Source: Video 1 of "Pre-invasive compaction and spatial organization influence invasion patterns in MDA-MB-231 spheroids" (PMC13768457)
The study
The authors grow spheroids of MDA-MB-231 human triple-negative breast cancer cells (3,000 cells per round-bottom ultra-low attachment well, 72 h in a spheroid-forming extracellular matrix), with or without an added collagen-containing Invasion Matrix, and film how cells and matrix behave over the following days.

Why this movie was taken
It follows one spheroid that has a peripheral cellular aggregate beside it. The yellow circle marks the aggregate region and stays at a fixed position; the dark mass next to it is the primary spheroid. Invasion Matrix is probably present, but the caption does not say so. Label-free phase contrast, 4x objective, stitched view of a whole well, single panel; z-stacks were acquired, but the plane shown is not stated. Images were taken every 123 min and are shown at 1 image per second, so many video frames are repeats (about 18 distinct). No clock is printed. Scale bar 500 µm. The paper does not identify the other dark lines and specks in the well.

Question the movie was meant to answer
How do the peripheral aggregate and the neighbouring spheroid change in shape and arrangement over time, if at all?

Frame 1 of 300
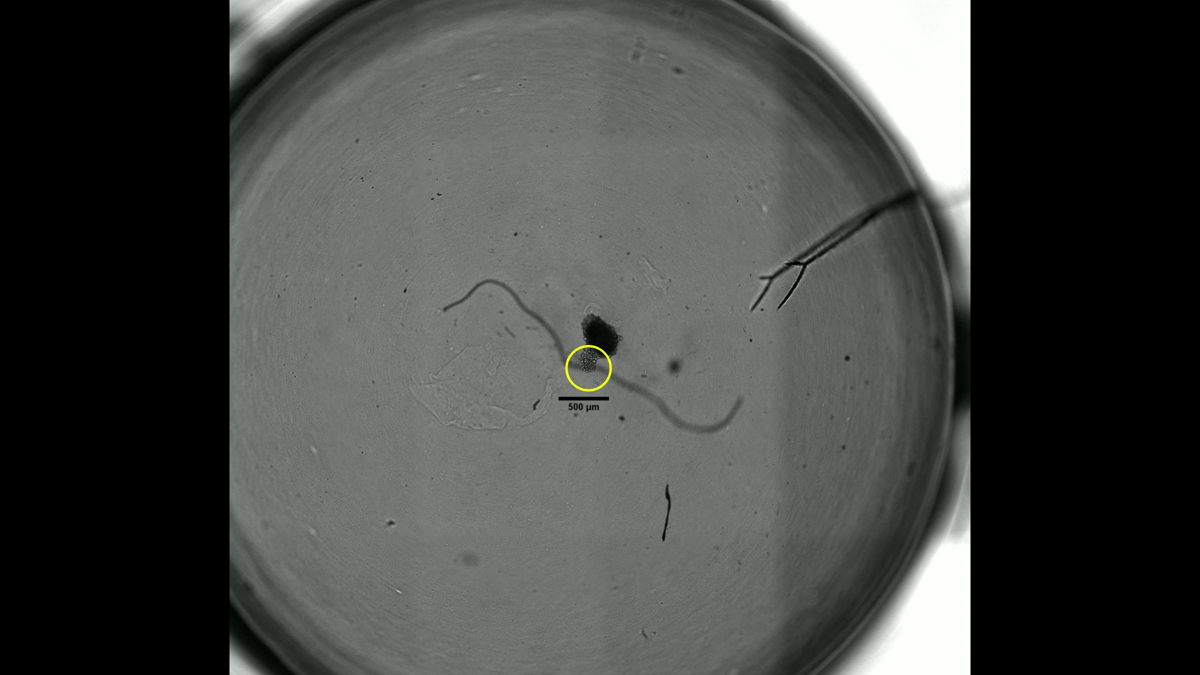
MDA-MB-231 cells, a mesenchymal-like triple-negative breast cancer line, have been gathered into a spheroid in a well whose surface gives them little to adhere to, leaving them to hold on to each other and to the supplied matrix. In other work these cells have little E-cadherin and depend largely on integrin binding to matrix to compact, so they often form loose or irregular clusters. Given fibrillar collagen, they typically pull on it with actomyosin and migrate along it. If Invasion Matrix is present here, as is probable, both behaviours are possible.

At the start, the primary spheroid is a compact, slightly elongated mass roughly 400 µm long, so thick with cells that little light passes through. Beside it, inside the circle, lies a smaller, grainier aggregate in which light still passes between cells, suggesting looser or thinner packing. The two already touch or nearly touch, and no clear invasive strands leave the spheroid at this magnification. The aggregate may be cells that never joined during formation or cells shed later; one frame cannot tell.

The movie tests whether this satellite stays separate, disperses, compacts or merges. The long curved and branched dark lines are far larger than cells and remain unidentified; they could be fibres or matrix features, and nothing shows them to be cellular.

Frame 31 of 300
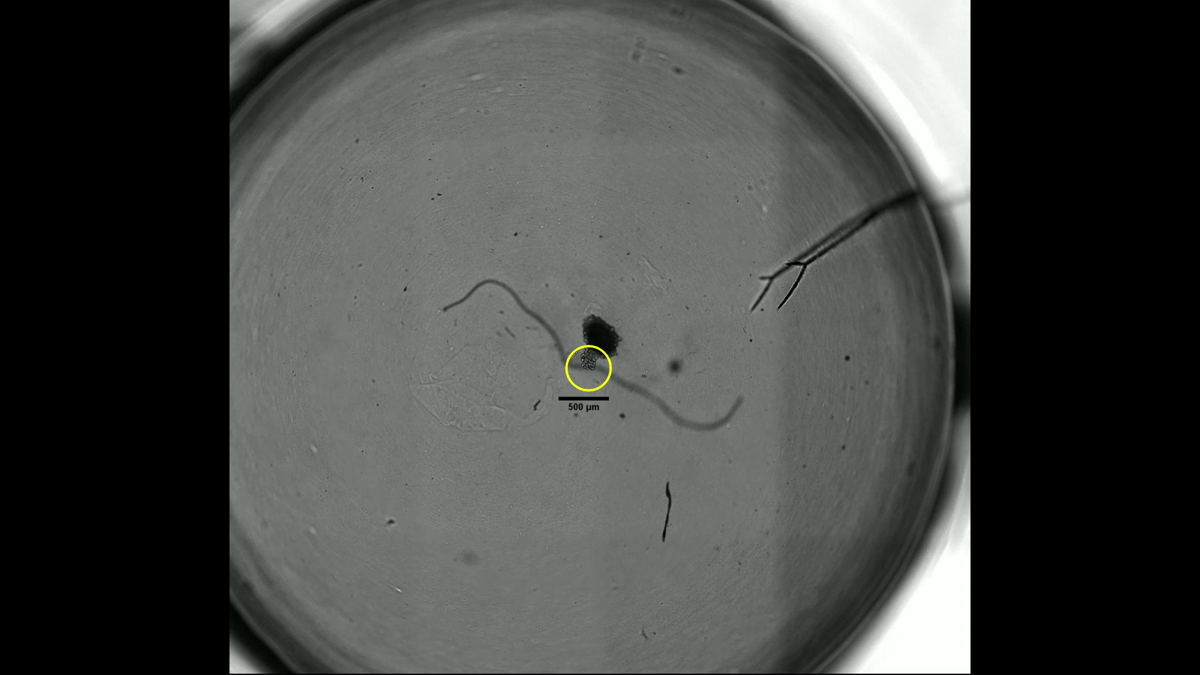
Over roughly the first two hours (probably a single imaging interval), the spheroid and its satellite hold their arrangement. The primary spheroid keeps its size and compact, slightly elongated form, and the aggregate stays against the same side of it, neither dispersing nor being clearly drawn in. The aggregate's cells look slightly coarser and more distinct, which could be early local rounding or rearrangement, but a small focus shift would look the same, so I would not call it compaction yet.

This lag is plausible. In other work, cells in collagen need time to build integrin adhesions and actomyosin tension before matrix or neighbouring clusters move visibly, and single-cell crawling over this time would be hard to resolve at 4x. The long curved and branched lines also keep their shape and position, so there is no sign yet of large-scale pulling on them, whatever they are.

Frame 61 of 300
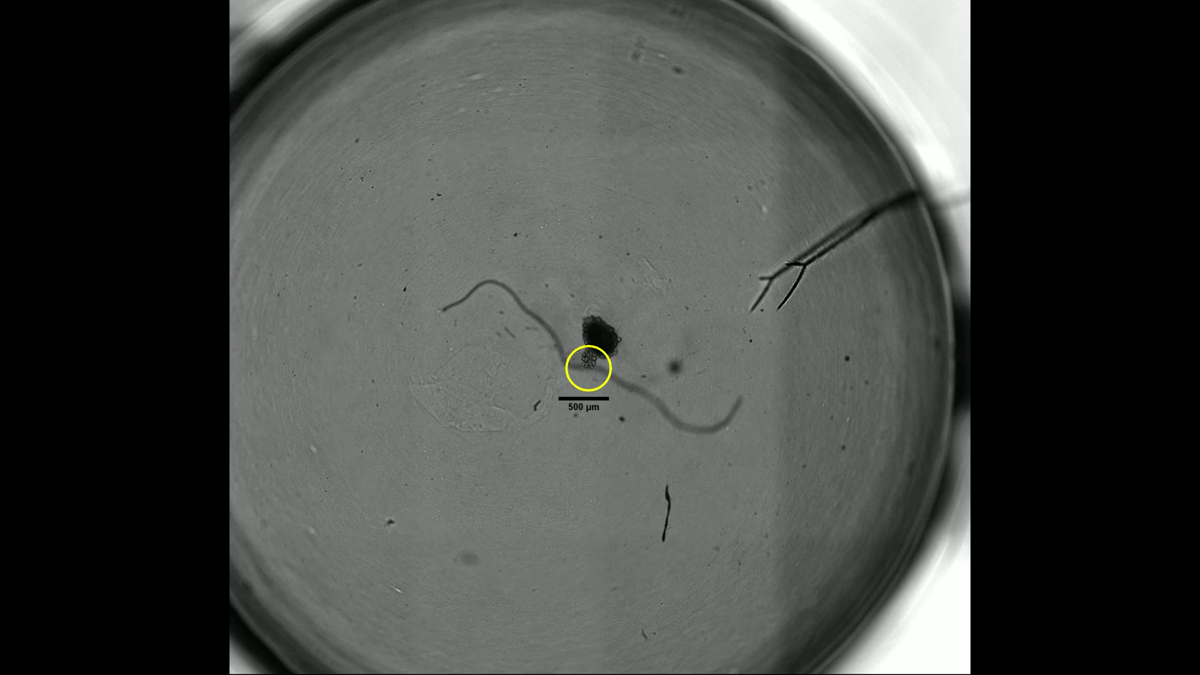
Over roughly the next two hours (one imaging interval), the satellite appears to be tightening into a cluster rather than scattering. Its cells now form a coarser, slightly more compact, grape-like group with clearer outlines, still pressed against the same side of the primary spheroid. The coarsening I hesitated over at about two hours has persisted, so local rounding and regrouping is now more likely, though a focus drift is not excluded. Some of the rounded units look wider than one cell, so neighbours may be packing into small clumps. Probably the cells are shortening under cortical actomyosin tension while integrin-matrix links and weak cell-cell contacts hold them together.

The spheroid keeps its overall size and place, but its margin looks more knobbly on the side away from the aggregate, as if surface cells were rounding or shifting. No invasive strands are visible, and the boundary between the two masses remains, so they are in contact but not merged. The long lines nearby stay essentially in place, giving no sign of strong, large-scale matrix pulling.

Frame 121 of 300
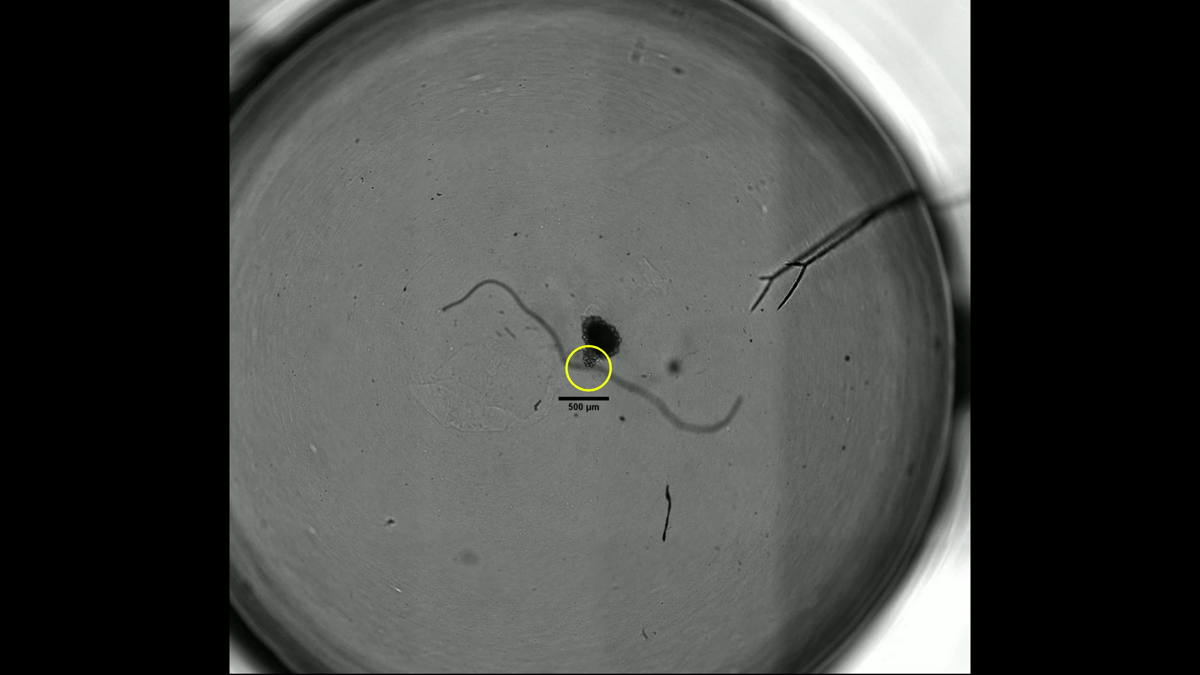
The satellite now seems to be knitting onto the primary spheroid rather than just lying against it, and the first cells are pushing out beside the contact. Over roughly four hours (two imaging intervals), its coarse, grape-like cells have become a darker, slightly shorter cluster, and the gap at the contact is harder to make out. Probably its cells are adhering to spheroid surface cells or shared matrix and pulling inward by actomyosin contraction. Overlap in depth or a focus change could also blur that boundary, so full fusion is not shown. In the notch where the two masses meet, a short bright row of cells, roughly 70 µm long, now reaches into the surroundings, and a small cell projects from the satellite's outer end. These may be the first protrusions, though they are too short to call strands.

The spheroid itself looks a little rounder, with a rim of distinct round cells around a dense core. This suggests that surface cells are rearranging, or are packed more loosely than the interior, while the mass as a whole stays in place. The long lines still keep their shape and position, but one small speck about 200 µm from the spheroid's edge has crept some 10 µm toward it since the start, so traction may be acting locally.

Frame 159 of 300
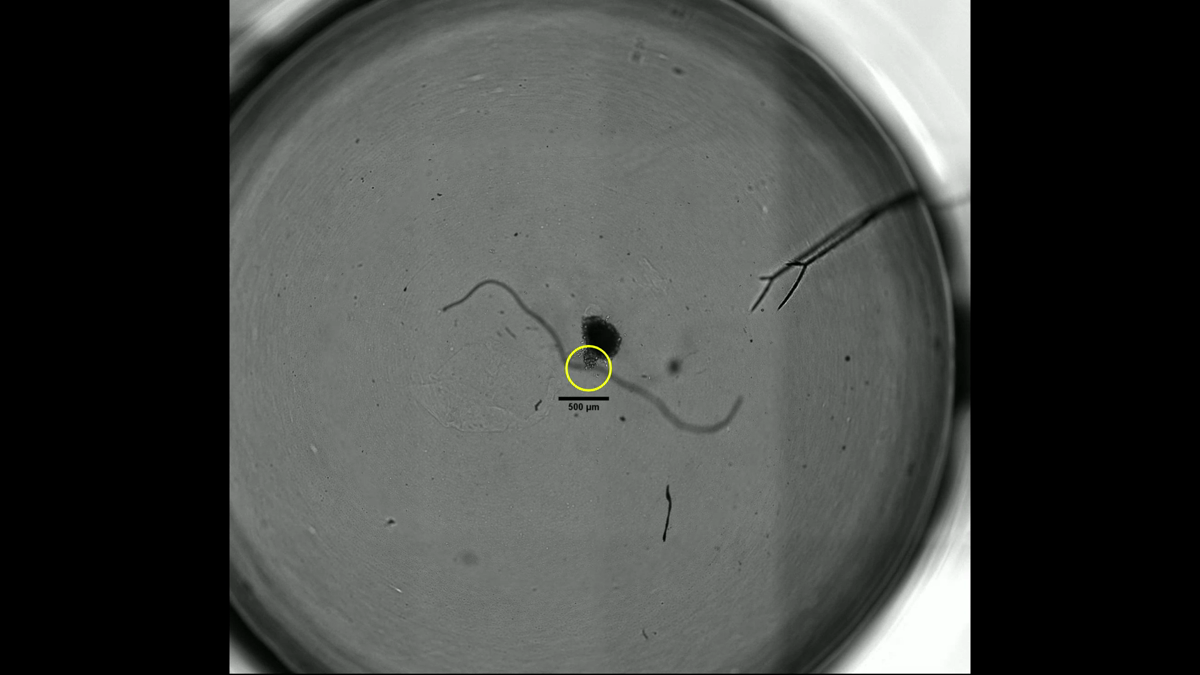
The spheroid begins to invade its surroundings while the satellite stays anchored to it. Over roughly two hours (one imaging interval), small bright cells have emerged from several parts of the margin at once. A pair projects about 50 µm from the shoulder away from the aggregate, a group spreads from the flank where the two masses meet, the row in the notch between them has lengthened, and one cell lies free beyond the far edge. They stand out singly or in short files, as expected if surface cells with weak cell-cell adhesion have built integrin grip and are pulling themselves into a fibrous matrix. Because they grow from the margin at different points, outward movement is likelier than a focus change, though these protrusions are still short.

The aggregate remains a granular cluster, now closely joined to the spheroid, and its outer end has become ragged with small cells, although it has barely moved. So local tightening and early outward movement coexist in the same mass. The rest of the spheroid's rim looks smoother and darker, with a flatter face opposite the aggregate, probably as remaining surface cells pack against the core.

The long lines keep their shape, which again gives no sign of long-range traction.

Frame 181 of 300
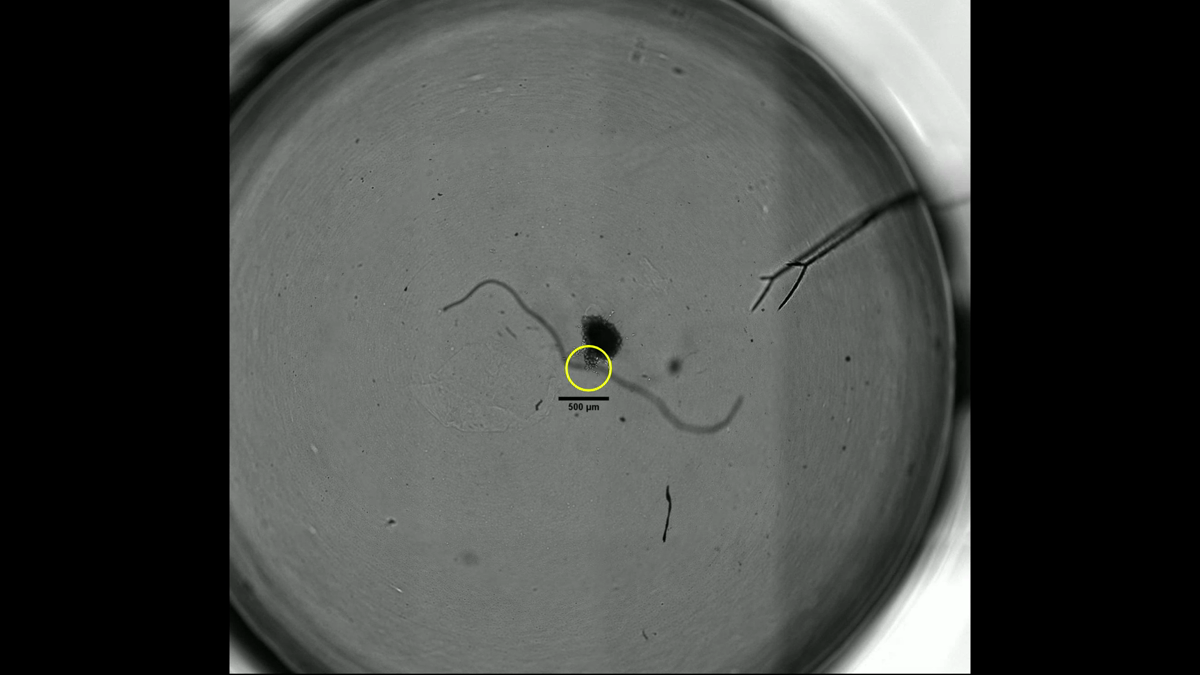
The first invading cells advance, and the satellite starts sending out its own. Over about two hours (one imaging interval), the pair on the spheroid's shoulder has become a short file reaching nearly 100 µm from the margin, its tip having moved roughly 60-70 µm. Beyond the far edge, two single cells now lie clear of the spheroid, so some cells escape alone while others remain in file. On the flank where the masses meet, more small cells have spread outward. This mixture fits mesenchymal-like cells: contact between neighbours can hold a file together, but not strongly enough to prevent individuals from breaking away.

The aggregate stays attached to the same side of the spheroid. Its body has not scattered, but its outer end is looser and a short row of cells extends from it. Some may be loose cells that previously lay just beyond it, so this row need not come entirely from the satellite. The contact between the masses is stable, but fusion is still not shown.

The spheroid keeps its size, and its rim is breaking up into fine spikes and grain, consistent with surface cells turning outward. The branched and curved lines stay unbent, so long-range matrix pulling remains unsupported.

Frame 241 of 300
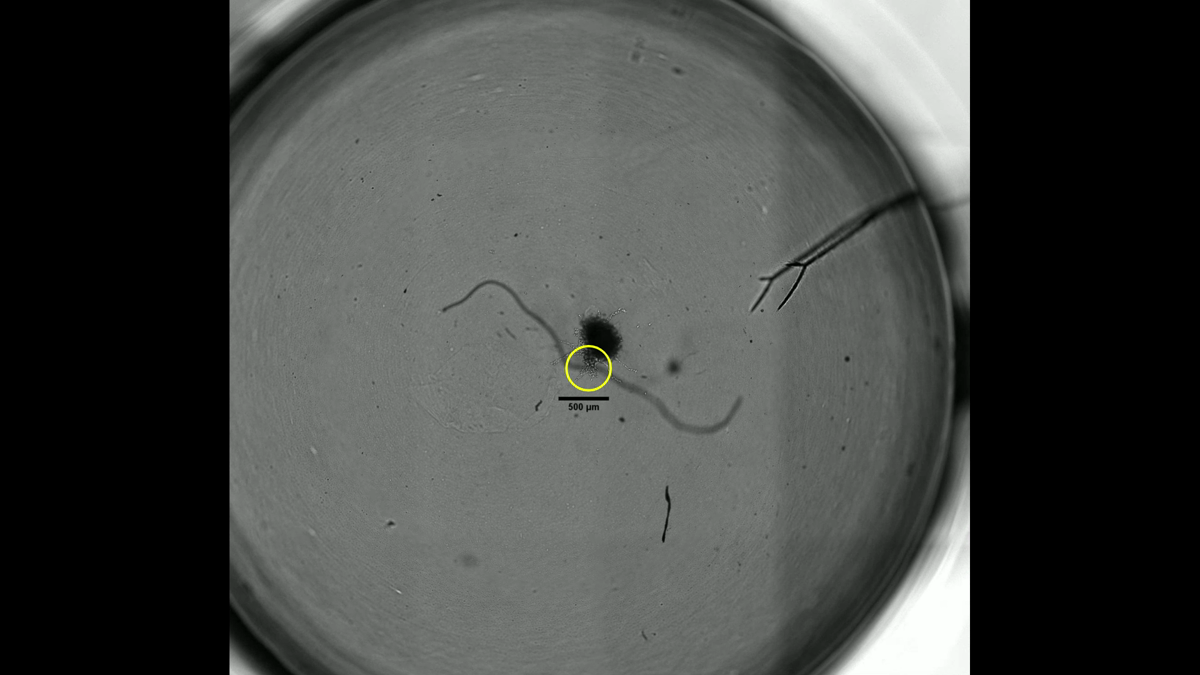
Invasion is now established: both the spheroid and the satellite send multicellular strands outward while the core stays dense. Over roughly four hours (two imaging intervals), the file at the spheroid's shoulder has grown to about 200 µm, and others of about 300 µm extend from the flank where the masses meet and from the spheroid's edge on the other side of the satellite. Their cells follow one another in chains, as when a leading cell pulls on and opens the matrix and followers use its track. Tips advance at about 30-45 µm per hour along the shoulder strand, and up to about 70 elsewhere. In other work single MDA-MB-231 cells average about 18-24 µm per hour in 1-3 mg/mL collagen (PMC11327030), so the speeds here are fast but within reach of active crawling. Single cells also move away beyond the far edge.

The satellite has changed most in form. Its body remains attached to the spheroid, but its outer end has opened into a fan of short strands reaching up to about 200 µm. It is therefore acting as a second source of invasion beside the spheroid, rather than being drawn in. The spheroid's angular outline has become rounder, with a fuzzy rim of short projections.

The long lines remain unbent, but the small speck about 200 µm from the edge has now crept over 20 µm inward since the start, consistent with local pulling on matrix.

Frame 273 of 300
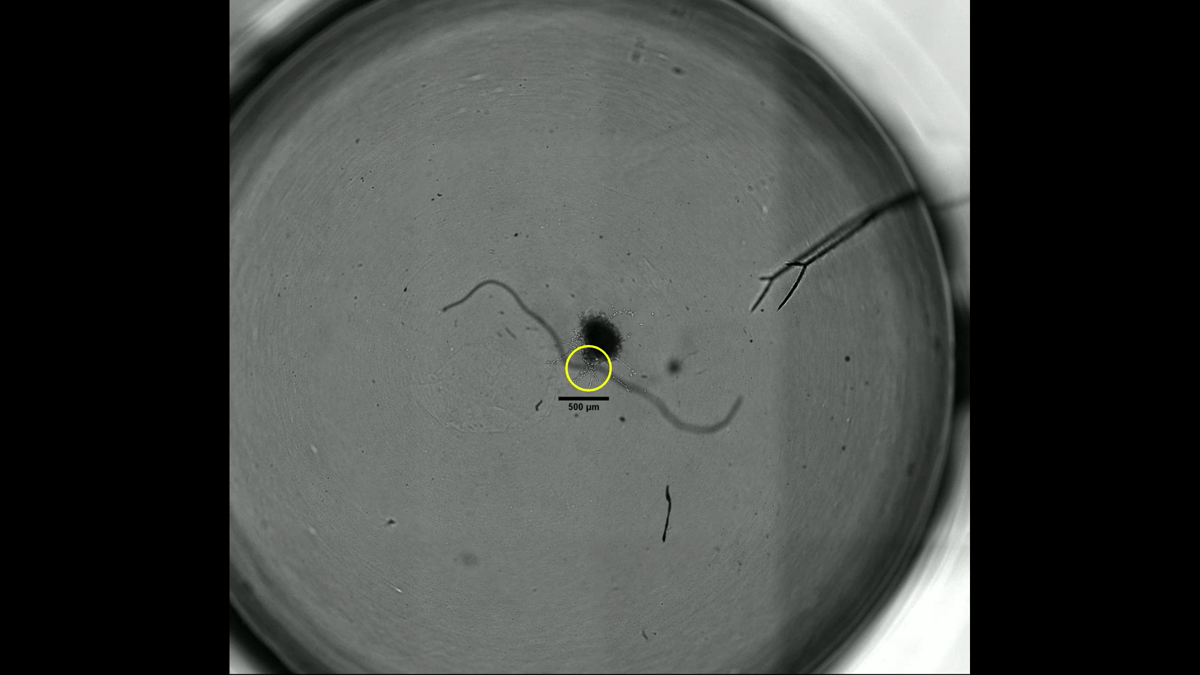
The invading strands continue to lengthen and branch, and the satellite turns further into an invasive front. Over roughly two hours (one imaging interval), the shoulder strand has reached about 270 µm and gained a side branch, while strands from the flank and from near the notch between the masses extend to almost 400 µm. Another, on the spheroid's edge beside the satellite, has hardly lengthened but has straightened into a thin line with a small group of cells at its tip, as if under tension. More cells also crowd the flank. The dense core keeps its place and size, so cells are leaving from the rim and satellite.

The satellite's body is still joined to the spheroid, and cell files radiate from its outer end to about 230 µm, with one or two cells detached ahead of them. Its compact outline is being lost by outward migration, not by simple thinning. Because these strands extend ones already present and their tips mostly move at tens of micrometres per hour, crawling explains them better than drifting debris or a focus shift. The two masses now look like one invading body, but without labels it is not possible to say whether their cells have mixed.

The long lines stay unmoved. The small speck beyond the far edge has now moved about 30 µm toward the spheroid since the start, so pulling appears local and uneven.

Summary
MDA-MB-231 cells have weak cadherin adhesion and form loose, vimentin-positive spheroids (PMC13116449), so cohesion depends largely on integrin-matrix binding and actomyosin tension. Here a dense primary spheroid, about 400 µm long, began in contact with a looser satellite aggregate. The file holds ten distinct images; at 123 min each they span about 18.5 h. By about 4 h the satellite had coarsened into a grape-like cluster, and by about 8 h it was darker, slightly shorter and less distinct from the spheroid, while the first cells appeared in the notch between the two. From about 10 h cells left several parts of the margin. By about 12 h short files and single escaping cells were clear. By about 16 h both masses carried multicellular strands, and by about 18.5 h these reached roughly 230-400 µm. The core stayed in place and became rounder in outline. The simplest reading is a lag of adhesion and rearrangement followed by active invasion, in chains and as single cells, from both spheroid and satellite.

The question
The movie answers the question largely. Frames 1, 61 and 121 show the satellite staying against the same side of the spheroid while becoming coarser, then shorter and more closely joined. Frames 159 and 181 show cells projecting from the spheroid and then from the satellite's outer end. Frames 241 and 273 show the satellite as a fan of strands still attached to the spheroid, which has its own strands. The pair therefore changes from two rounded masses into one continuous invading arrangement. The strands lengthen from image to image, so a focus change alone does not explain them. Whether cells of the two masses mixed is unresolved: neither is labelled and overlap in depth is possible. Full fusion is not demonstrated.

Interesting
First, invasion starts only after about 8-10 h and then proceeds from several places. Strand tips mostly advance at 25-45 µm per hour, faster than the 18-24 µm per hour mean of single cells in 1-3 mg/mL collagen (PMC11327030). Tips are a selected, leading population, so the gap may be selection. Confidence in the timing is high, in the cause low. Imaging every 10 min with MMP or ROCK inhibitors would test whether matrix cutting or contraction sets the lag.

Second, the earliest projecting cells appear where the spheroid and satellite meet, and long strands later leave from beside that contact. The junction may concentrate tension or align matrix, but this is one spheroid and confidence is low. Differently labelled core and satellite cells, with collagen imaging, would test it.

Third, one small speck about 200 µm from the spheroid's edge crept about 30 µm inward over the movie, beginning before strands formed, while neighbouring specks and the long lines barely moved. In fibroblast spheroids, contraction of collagen also precedes invasion (PMC13639091). One speck is weak evidence, so confidence is low; embedded beads would map traction. The long lines are poor sensors, since the branched one reaches the well wall and may be a fibre or plate scratch. A faint wrinkled outline over 1 mm across beside the spheroid also fades, mostly by about 8 h; it could be a matrix film settling or a focus effect.

